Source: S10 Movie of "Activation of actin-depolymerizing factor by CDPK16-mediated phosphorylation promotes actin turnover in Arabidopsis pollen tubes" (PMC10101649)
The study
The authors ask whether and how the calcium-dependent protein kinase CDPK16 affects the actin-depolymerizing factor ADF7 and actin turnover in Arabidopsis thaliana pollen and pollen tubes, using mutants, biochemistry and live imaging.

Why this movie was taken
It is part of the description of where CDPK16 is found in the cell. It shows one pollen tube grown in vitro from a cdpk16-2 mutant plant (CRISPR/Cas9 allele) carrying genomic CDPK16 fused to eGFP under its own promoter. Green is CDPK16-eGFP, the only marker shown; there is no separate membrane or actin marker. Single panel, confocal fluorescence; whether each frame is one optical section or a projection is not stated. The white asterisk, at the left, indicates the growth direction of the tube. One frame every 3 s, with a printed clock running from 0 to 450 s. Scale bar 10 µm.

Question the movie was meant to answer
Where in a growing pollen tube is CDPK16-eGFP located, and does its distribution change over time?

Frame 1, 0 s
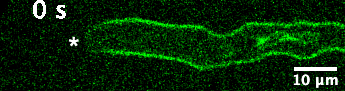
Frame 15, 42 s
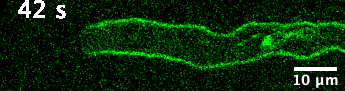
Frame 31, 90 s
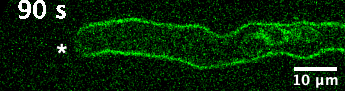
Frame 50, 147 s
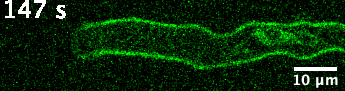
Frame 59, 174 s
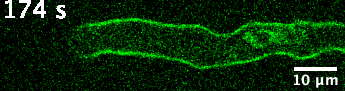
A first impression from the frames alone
CDPK16 outlines a mobile, eyeglass-shaped internal membrane, probably the inner vegetative plasma membrane around the sperm pair. Seen: CDPK16-eGFP outlines two tandem rings with darker interiors, a bright bridge and a front knot. The leading ring is clearest at about 147, 243 and 306-321 s, and the trailing ring at 243 s. The structure moves as one body. Known: the two sperm cells travel linked, inside a membrane of vegetative origin. Inference: a lipid-anchored kinase made by the vegetative cell could coat this membrane as it coats the plasma membrane. The background does not mention such a pool, which would place a Ca2+-dependent kinase and possible actin substrates directly around the cargo. Sperm expression, a folded vacuole or another endomembrane would be alternatives.

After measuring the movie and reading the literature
Pollen kinase probably coats the sperm pair's wrapping
In both pollen tubes shown by the authors, a calcium-regulated kinase outlines two linked rings that look like the membrane wrapped around the two sperm cells, although the authors labelled them as the membrane of the tube's own nucleus and no marker has tested either reading.

What is missing comes first: no movie or figure seen combines CDPK16-eGFP with a sperm, nuclear or vacuolar marker, so the identity below is inferred.

Pollen tubes carry two sperm cells that cannot swim. The pair travels inside a membrane made by the vegetative cell, the inner vegetative plasma membrane, tethered by a tail to the vegetative nucleus ahead. The first reader proposed that CDPK16-eGFP outlines this wrapping.

The structure is real: two linked rings appear in 2 of 2 tubes, this movie and Fig 6C. Ring contrast is 26-60 grey levels against 8-15 in empty cytoplasm, and centres lie 6.8-7.9 µm apart in frames 34-110. The parts move together, nearly still to about 150 s, then at up to 4.6 µm/min, faster than the tip at about 1.6 µm/min. The centre is 42-49 µm behind the tip. From about frame 120 the rings cannot be separated.

A faint strand runs from the knot to a faint compartment ahead. It reproduces between odd and even frames in frames 73-92 (0.81; cytoplasm at most 0.39) but not in frames 25-44 (0.22).

The source paper shows the structure and calls it the membrane of the vegetative nucleus; no nuclear marker is described for this in the passages read. Fig 6C fits that label poorly: two closed rings without FM4-64, and a dye-dark area just ahead.

The nearest paper opened, PMC9909283, shows a vegetative-cell, lipid-anchored reporter labelling an eyeglass-shaped membrane around two sperm nuclei, with a tail to the vegetative nucleus (also). The source cites the same lipid modifications for CDPK localization. I infer a sperm-pair boundary (about 80%), most likely its vegetative membrane (about 66%).

Several results do not help. Lumens are not darker than cytoplasm. None of 4 grains in S9 shows an eyeglass; one has a ring, one a tailed spot. The promoter is native, so sperm expression remains possible, and light microscopy cannot separate the two membranes. A lobed nucleus or vacuole also remains possible.

Lipid-anchored proteins are already known on this membrane, so this is a new case of a known kind. What is left as new is a candidate Ca2+-dependent kinase there and a likely mislabel in a published figure. Lipid anchoring as the cause, and any effect on actin or sperm transport, are untested. A nuclear stain with a sperm marker would decide: sperm nuclei inside both rings support it; one vegetative nucleus filling both refutes it.

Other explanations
1. Vegetative nuclear envelope, the source paper's label (about 13%). For: authors' annotation; the nucleus can be lobed (general knowledge); lumens are not empty. Against: no nuclear marker is described in the passages and figures seen; two closed rims with a bright bridge in 2 of 2 tubes; a possible second compartment ahead where the nucleus is expected. The small grain ring is weak evidence (one grain, one section, fit at the lowest radius tried).
2. Sperm plasma membrane from CDPK16 made in sperm (about 14%, part of the 80% above). For: native promoter; the two membranes look alike. Against: the tube plasma membrane is labelled, so vegetative expression is sufficient; this does not exclude sperm expression.
3. Folded vacuole or other endomembrane (about 6%). For: could give rings and red-dark areas, including the compartment ahead. Against: a paired, bridged body that keeps its form for over 5 min and repeats in another tube.
4. Noise, drift or display artefact (about 1%). Against: ring scores above control in all 9 blocks; repetition in Fig 6C.

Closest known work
Nearest, opened: PMC9909283. Vegetative-cell-expressed Lyn24-mNeonGreen, with myristoylation and palmitoylation signals, labels an eyeglass-shaped IVPM around two sperm nuclei with a tail to the vegetative nucleus. Same: shape, tail, lipid-anchor class. Differs: artificial reporter with a nuclear marker, no kinase. It also names ROP proteins and MTL/ZmPLA1/NLD as peripheral IVPM proteins. What is left as new: a native Ca2+-dependent kinase as a candidate for this membrane, and a likely mislabel in Fig 6.
PMC8062503 (opened in passages): same reporter and pattern; sperm tail tethered to the nucleus. No CDPK in the passages read.
PMC7529407 (opened in passages): nucleus ahead of sperm, about 65 µm from the tip in semi-in-vivo tubes.
PMC8677622 (opened in passages): says MTL/ZmPLA1/NLD targets the endo-plasma membrane.
PMC8622735 (opened by keyword): no match for CPK or IVPM terms.
PMC8327379 (tried): not in the open collection.
Search abstracts only: PMC3668125, AtCPK5 at the plasma membrane through myristoylation; PMC5973587, maize pollen ZmCPK32 on the plasma membrane and internal puncta through N-terminal acylation.
None of the eight searches showed a CDPK assigned to the IVPM; titles and abstract openings only, in a limited open collection.

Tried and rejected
Noise and drift: rejected.
Lumens emptier than cytoplasm, as evidence that sperm exclude the kinase: came out against; cores are at or above cytoplasm level.
Front contour: first controls invalid (wall included). Repeated with the wall masked: supported in frames 73-92, not in frames 25-44; the value for frames 93-112 may include the ring body.
S9 ring size: best radius was the smallest tried, so about 2.3 µm is rough.
S9 as a repeat of the eyeglass: not found, 0 of 4 grains.
Lifeact movies as negative controls: uninformative in the frames viewed.
Faint compartment as a proven nucleus: not claimed; a vacuole would also fit.

